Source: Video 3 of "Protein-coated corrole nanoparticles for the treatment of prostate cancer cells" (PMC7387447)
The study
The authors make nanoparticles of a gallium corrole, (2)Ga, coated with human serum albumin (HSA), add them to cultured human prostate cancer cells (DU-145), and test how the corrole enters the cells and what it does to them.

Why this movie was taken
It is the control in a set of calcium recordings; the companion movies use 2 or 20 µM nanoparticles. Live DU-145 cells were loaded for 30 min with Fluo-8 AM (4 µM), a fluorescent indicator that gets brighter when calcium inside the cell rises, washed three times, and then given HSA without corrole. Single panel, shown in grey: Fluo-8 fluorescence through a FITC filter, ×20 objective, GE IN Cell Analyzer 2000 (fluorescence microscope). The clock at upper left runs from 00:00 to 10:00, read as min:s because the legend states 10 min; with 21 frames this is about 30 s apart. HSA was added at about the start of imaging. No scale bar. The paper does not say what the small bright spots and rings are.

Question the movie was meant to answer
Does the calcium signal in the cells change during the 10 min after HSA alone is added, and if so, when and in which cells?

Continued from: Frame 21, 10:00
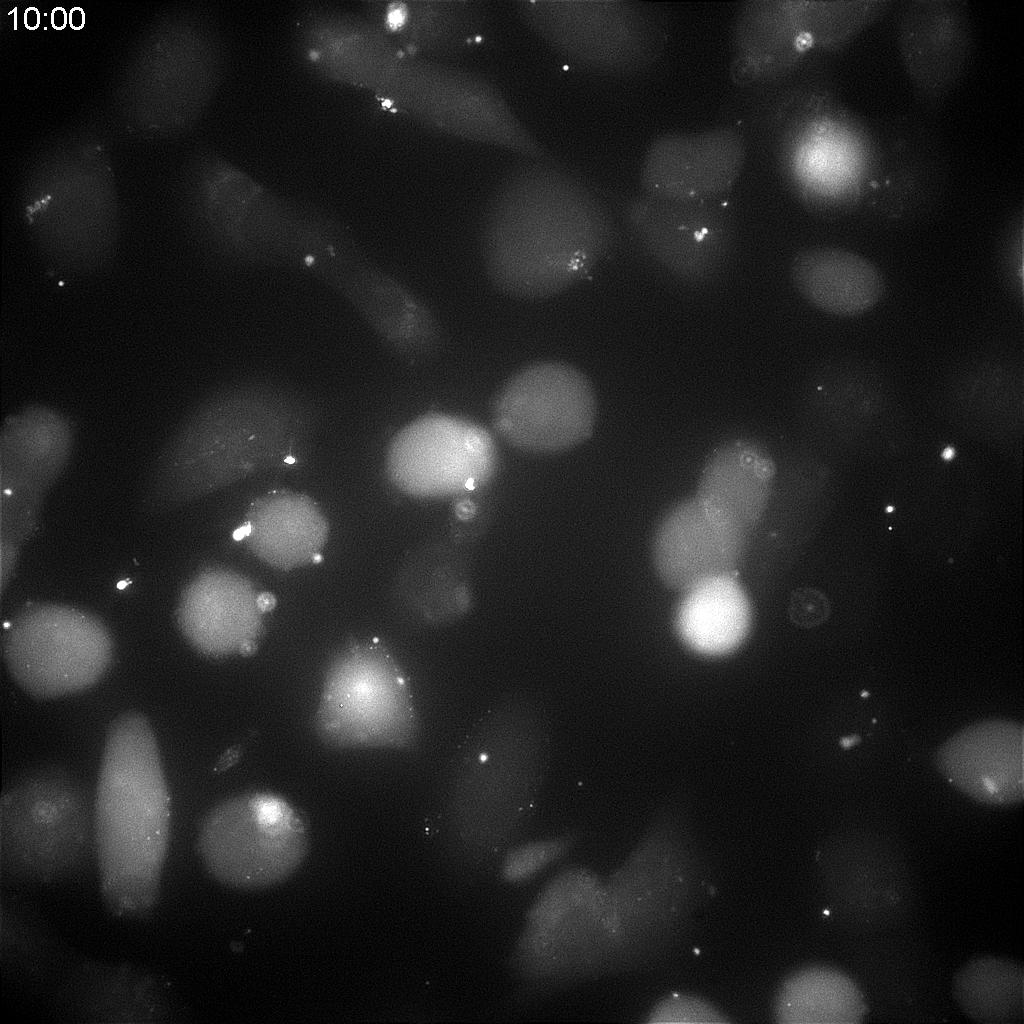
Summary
Resting DU-145 cells keep cytosolic calcium low by pumping it out across the plasma membrane and into the endoplasmic reticulum. Opening channels should brighten trapped Fluo-8 within seconds. Over ten minutes with HSA, the cells showed no large shared brightening: dim spread cells stayed dim, and no wave passed between neighbours. Leak and pumping therefore appear balanced in most cells.

Most cells did drift together: about 10% down by 03:00, back near the start by 06:00, then down to about 18% below it by 10:00. Lamp, focus, bleaching or dye loss could cause this; a common calcium change is possible but less likely. Against it, one cell of the overlapping pair at the field edge brightened by nearly half from 03:00 to 05:30 and was back by 07:30, and the bright cell of the central pair rose about 30% to 06:00 before falling. The clipped core of the upper saturated round cell shrank from 06:00, and its signal dropped sharply between 08:00 and 08:30; the lower saturated cell faded more gradually, mostly below saturation by 10:00. The dim cell above the central pair steadily withdrew an extension and rounded up. Loose particles drifted independently throughout.

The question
Mostly no: HSA alone produced no shared or sustained calcium rise. The best candidate for a single-cell response is the edge-pair cell (up from 03:00, peak 05:30, back by 07:30); it is slow, lies at the field edge and may not be due to HSA. The smaller upturn in the central compact cell (03:00–06:00) is ambiguous. The clear late changes, in the two saturated cells, are losses of signal. Spikes shorter than 30 s, shifts of about 10% hidden in the shared drift, and rises in saturated cells could escape. There is no pre-addition baseline. This field has no positive control of its own, but in the companion recording with 20 µM nanoparticles most cells brighten strongly from about 02:00 to 03:30 and many saturate, so the method can report a large rise in this cell line.

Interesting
1. Both saturated cells lose signal late, the upper one with a step. Brief dye leakage, falling calcium or movement out of focus could explain this. I am confident of both losses and unsure of the cause. Shorter exposure, propidium iodide, a calcium-insensitive dye and z-stacks would separate these.

2. A cell rounds up without a large calcium rise: the dim cell above the central pair shortens by about 30% between 03:00 and 10:00 while its neighbours stay put. Its Fluo-8 becomes about a fifth brighter relative to other cells, as expected if the same dye is gathered into a thicker body. The spindle-shaped cell shrinks slightly too. Washing, cooling or weakening adhesion could cause retraction; so might lipid carried by albumin, since lysophosphatidic acid contracts fibroblasts through RhoA and ROCK (PMC8191289), but nothing here tests that. I am fairly confident of the first retraction, less of the second. Phase contrast or a membrane dye at 37 °C, with and without HSA, lipid-free HSA and a ROCK inhibitor would test it.

3. The edge-pair cell's slow rise and fall may be spontaneous calcium activity in a culture with no stimulus. Confidence is moderate that the signal changed, low that it was calcium. A no-addition control, faster frames and a calcium-insensitive reference dye would tell.

4. Bright bodies stay attached to several cells, and one pair swings around its anchor by 04:30. They could be tethered blebs, vesicles or adherent debris. Attachment is fairly certain, identity is not. Membrane and annexin V labelling with confocal stacks would help.

